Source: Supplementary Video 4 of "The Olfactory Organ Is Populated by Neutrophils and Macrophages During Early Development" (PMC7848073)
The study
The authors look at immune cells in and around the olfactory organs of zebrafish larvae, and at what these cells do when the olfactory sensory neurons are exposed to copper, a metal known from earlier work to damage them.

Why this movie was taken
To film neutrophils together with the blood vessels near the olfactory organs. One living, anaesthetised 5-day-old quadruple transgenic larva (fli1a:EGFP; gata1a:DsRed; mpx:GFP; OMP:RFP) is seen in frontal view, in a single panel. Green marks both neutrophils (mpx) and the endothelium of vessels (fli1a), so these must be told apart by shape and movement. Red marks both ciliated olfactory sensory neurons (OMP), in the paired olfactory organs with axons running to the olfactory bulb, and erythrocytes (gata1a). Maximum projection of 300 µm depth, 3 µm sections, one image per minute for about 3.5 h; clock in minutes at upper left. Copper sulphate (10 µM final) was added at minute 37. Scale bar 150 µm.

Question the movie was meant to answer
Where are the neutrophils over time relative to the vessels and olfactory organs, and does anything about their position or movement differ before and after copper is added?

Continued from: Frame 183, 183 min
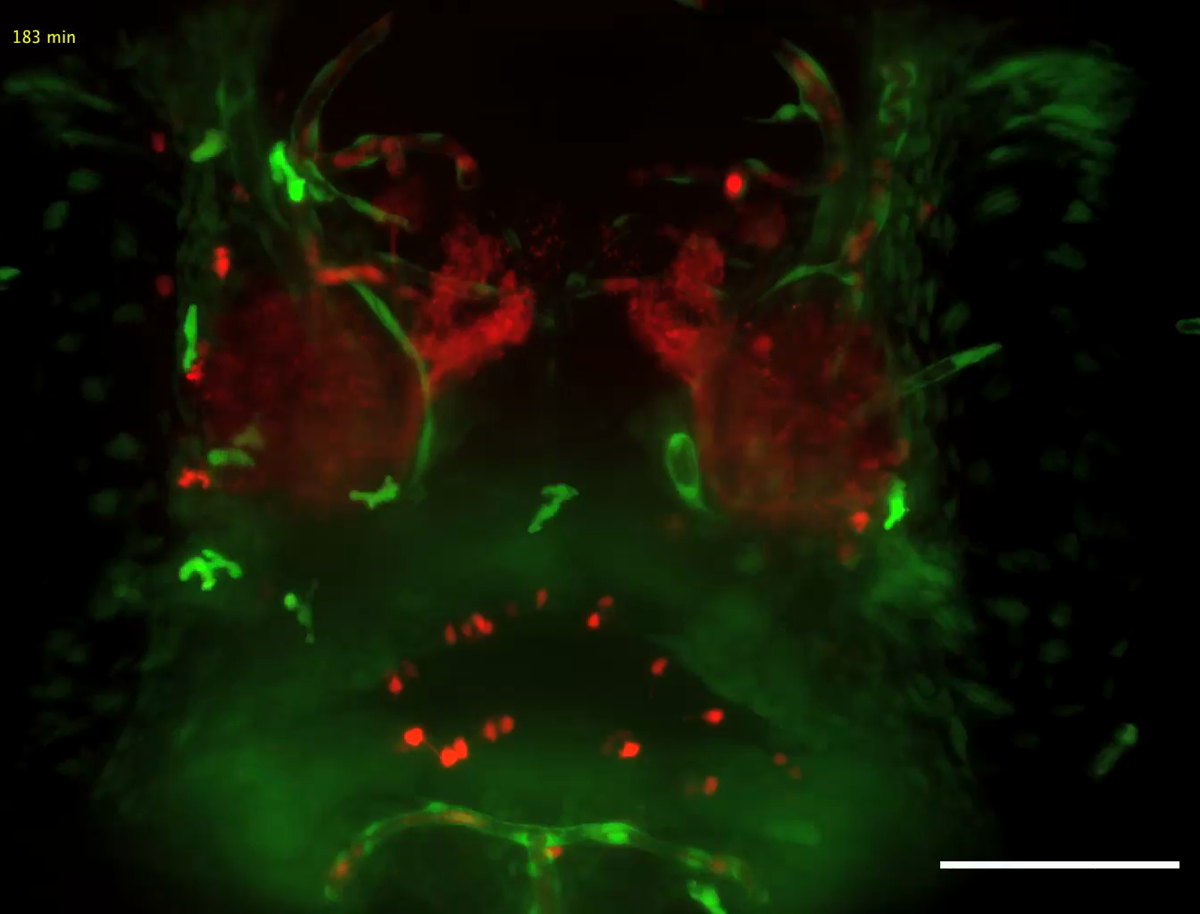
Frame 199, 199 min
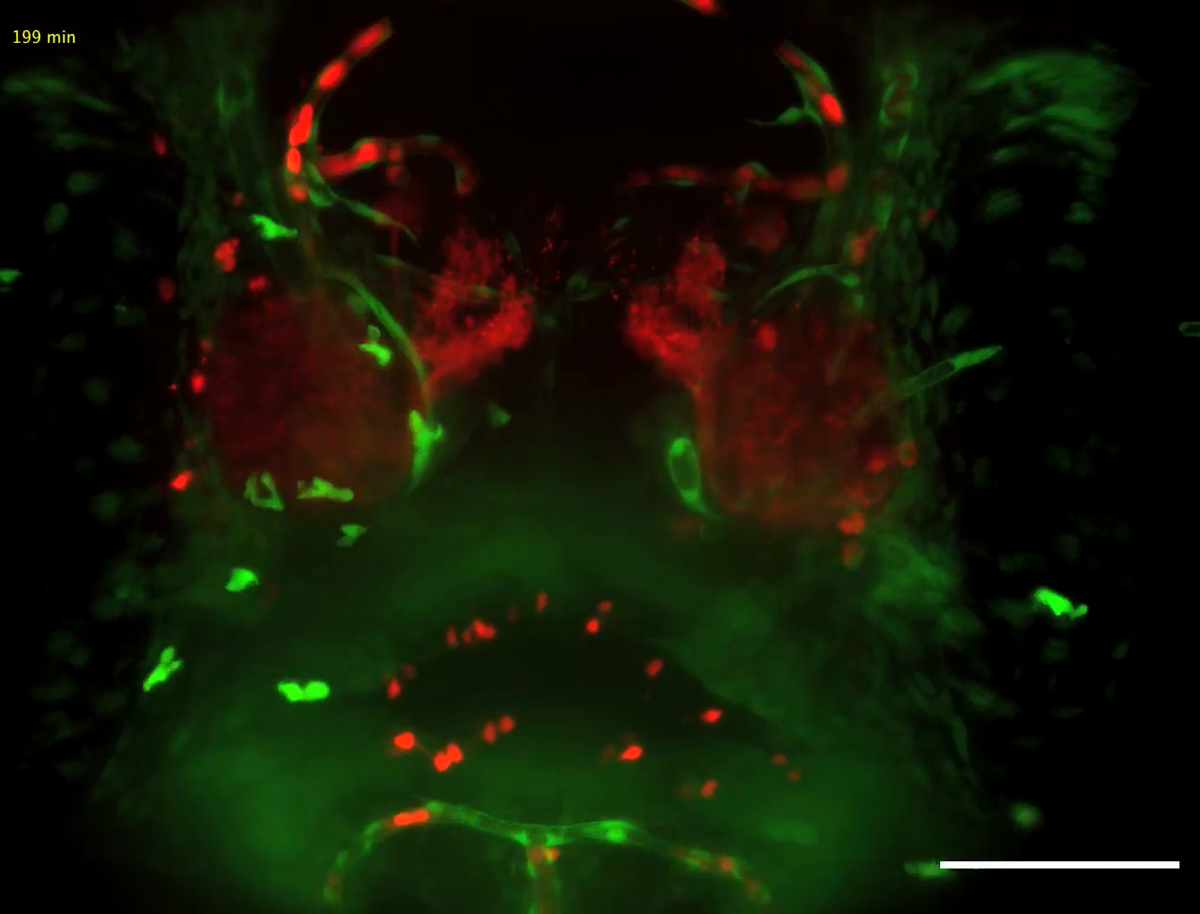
Between 146 and 162 minutes into copper, one neutrophil appears to cross the whole first organ, and others return to it. The dim cell over the lower lateral rosette climbs to mid-height by 184–185 min, turns medially by 188 min, and comes up as a bright compact body near the dorsomedial border at 190–191 min. Since entering from the lower border at 180 min, it has covered roughly 170 µm at about 15 µm/min. It stays dim across the rosette and brightens at the far edge, so it probably passed through or behind the epithelium.

The cluster beside the dorsal vessel loosens, and a cell stretches along the dorsal border at 191 min. Neutrophils reach the medial rim by 194–196 min, and one still lies against the medial vessel just below the axon exit at 199 min. This reoccupation weakens my suggestion that local cues were fading. Two others flatten over the lower border.

The opposite organ loses its last clear visitor: the lateral neutrophil overlaps the rosette's edge at 185 min, then crawls away at about 20 µm/min, and a midline cell nears that organ's vessel loop at 188 min, then turns back. Recruitment is therefore local and uneven. Axon bundles persist.

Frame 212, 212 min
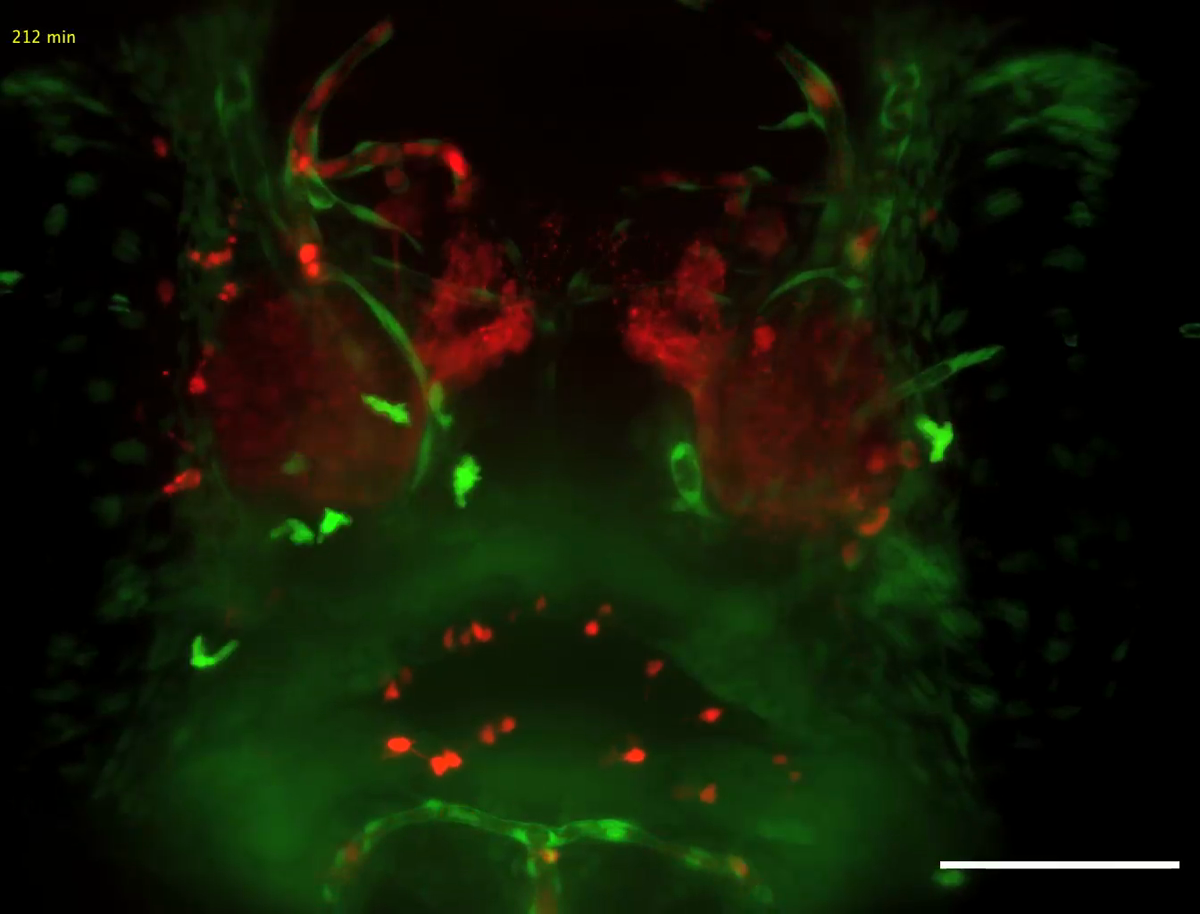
Between 162 and 175 minutes into copper, neutrophils briefly cluster on the first organ's ventromedial border and then disperse, so contact there still turns over within minutes. Cells leave the lower rosette border and line up along the medial vessel by 203 min, forming a tight group at its lower end at 205 min, perhaps through shared cues or signals between neutrophils. By 210 min the group has broken up, leaving a thin vessel, which supports crawling outside its wall. By 212 min, one cell lies toward the midline and two lie below the rosette.

A dorsal neutrophil crawls down over the medial rosette at about 15 µm/min from 208 min, while a dim cell overlaps the lower rosette. Depth is still unresolved, so entry remains unproven.

The opposite organ regains visitors, so its emptiness at 199 min was temporary. One neutrophil climbs past the lateral margin to the dorsolateral border at 205–207 min. A dim cell, probably the same one, then crosses the rosette from 208 min and reaches the medial vessel loop by 211–212 min, at roughly 30 µm/min and within or behind the epithelium. Another apparently climbs to the lateral edge by 212 min at roughly 35 µm/min. Axon bundles persist in both organs.

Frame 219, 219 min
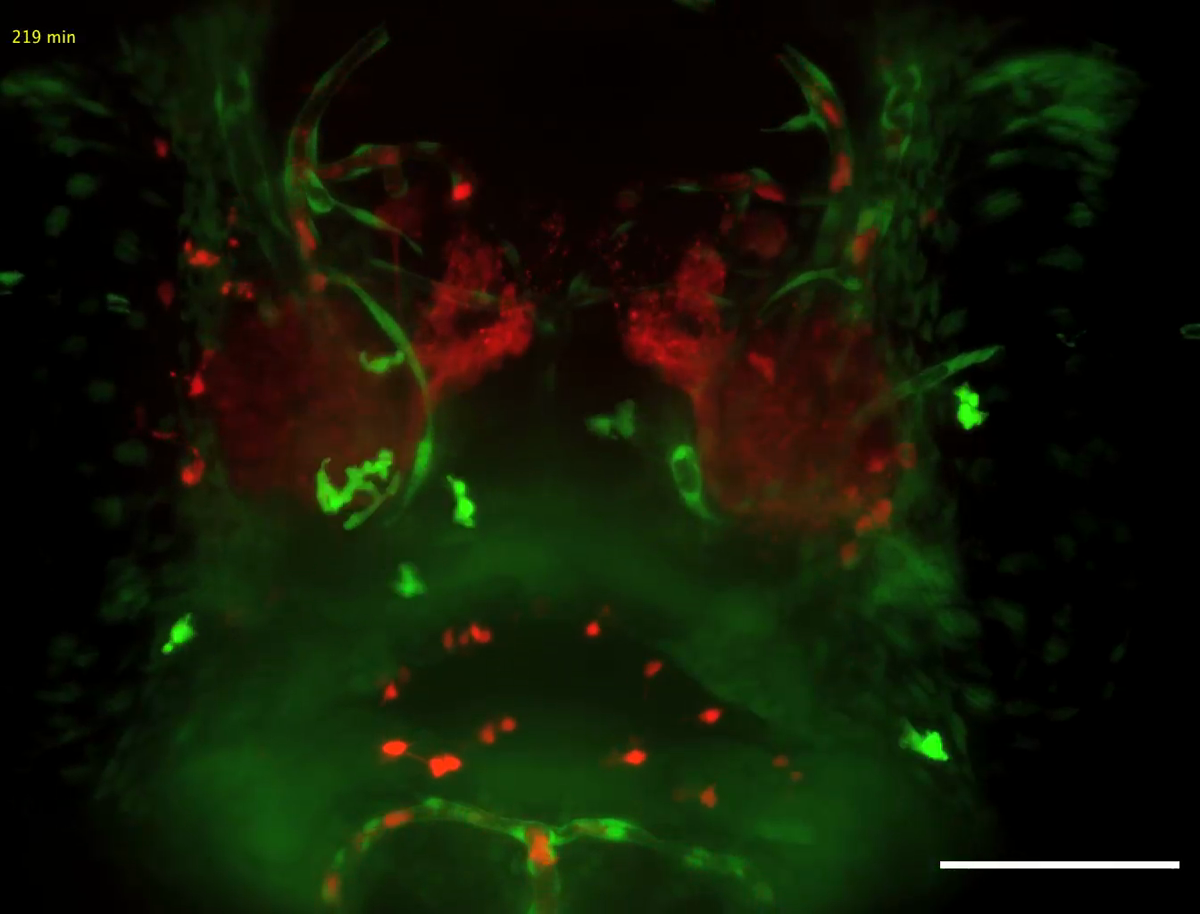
Between 175 and 182 minutes into copper, neutrophils regroup on the first organ's ventral side, so contact is still active late in exposure. Several small, dim bodies below the rosette give way to a bright cluster by 217 min, which moves up and spreads as branched processes over the ventromedial rosette by 219 min. It spans roughly 50 µm, too large for one typical neutrophil, so probably two or more have met, perhaps through injury cues or neutrophil-to-neutrophil signals. The cell over the medial rosette rounds up, pausing until 215 min, then crawls toward the axon exit and stretches. Overlap with the rosette is extensive, but depth is still unresolved.

A smooth spindle shifts down the medial vessel; its fit to the tube leaves travel inside possible.

The opposite organ keeps no visitor: a lateral neutrophil overlaps the rosette's lateral edge at 213–216 min, then withdraws, and the cell that reached the medial vessel loop emerges beside it and leaves toward the midline by 217 min. Another climbs from beside the mouth at about 20 µm/min. The axon bundles persist.

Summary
The larval olfactory organs expose ciliated sensory neurons to water while their axons run to the bulb; patrolling neutrophils guard the tissue around them. Before copper (1–36 min), about ten mpx-positive neutrophils crawled mostly between the organs and mouth and in lateral tissue, touching the organs only briefly (about 10 and 21–24 min). Copper at 37 min was followed first by a neuronal change: from about 40 min the OMP signal of both rosettes fell about five times faster than before, losing about a quarter by 85 min, then levelled off as the dendrite pattern blurred. Neutrophils followed. From 55–66 min they gathered medially, especially where one organ's axon bundle leaves the rosette, and some lingered by 85 min. Neutrophil area within about 20 µm of this organ rose roughly fivefold by 54–66 min and about tenfold after 114 min, through exchange: the exit emptied by 177 min, and the medial rim was reoccupied at 194–199 min. From 138 min dim neutrophils crossed both rosettes. The opposite organ drew intermittent visitors, most at 141–166 min. Numbers in view rose little, favouring redistribution, although cells enter from depth. Local injury cues probably guided them. Axon bundles persisted.

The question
Partly. Before copper, neutrophils lay mainly outside the organs; one in or against a medial vessel appeared to leave it at 7–9 min, so vessel exit is not unique to injury. Afterwards they spent more time at organ margins, axon exits and bordering vessels (66, 140, 166 min) and overlapped one rosette extensively (219 min). The change was delayed, uneven and reversible; a change in speed was not established. Crawling at roughly 15–30 µm/min, reversals and departures from vessel walls favour travel along the outside of vessels, although some intravascular movement remains possible. Some cells crossed a rosette from edge to edge, dim in the middle and brighter on emerging (138–150, 180–191 and 208–214 min), so they passed within or behind the epithelium; projection cannot say which. One larva with a short baseline and no untreated control cannot prove that copper caused the change.

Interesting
First, bright OMP- or gata1a-positive round bodies line the first organ's lateral margin from about 46–52 min, when one bright elongated cell there rounds up, and increase by 114–140 min; others settle at the opposite lower margin from about 90 min. Neutrophils overlap some (123, 161, 180 min) without visibly removing them. They could be dying neurons, phagocytes carrying neuronal debris, or stranded erythrocytes. I am confident they accumulate, but not what they are. Separately coloured OMP, gata1a and macrophage reporters would decide.

Second, rosette signal fell faster just after copper in both organs, while the axon terminals dimmed more slowly, partly as bleaching would. Copper may injure the exposed dendrites first. Confidence is moderate, because another copper-treated larva of this study (Supplementary Video 1) showed a gradual fall without so sharp a break; untreated larvae, a membrane reporter and cell-death staining would test it.

Third, the two organs recruit unequally, and neutrophils return repeatedly to the axon exit and shuttle both ways along the same vessel borders. These may be guidance tracks or gateways, or simply permissive tissue gaps. The repetition is clear, its cause speculative. Depth-resolved tracking in many larvae, with vessel ablation or chemokine-receptor inhibition, would test this.

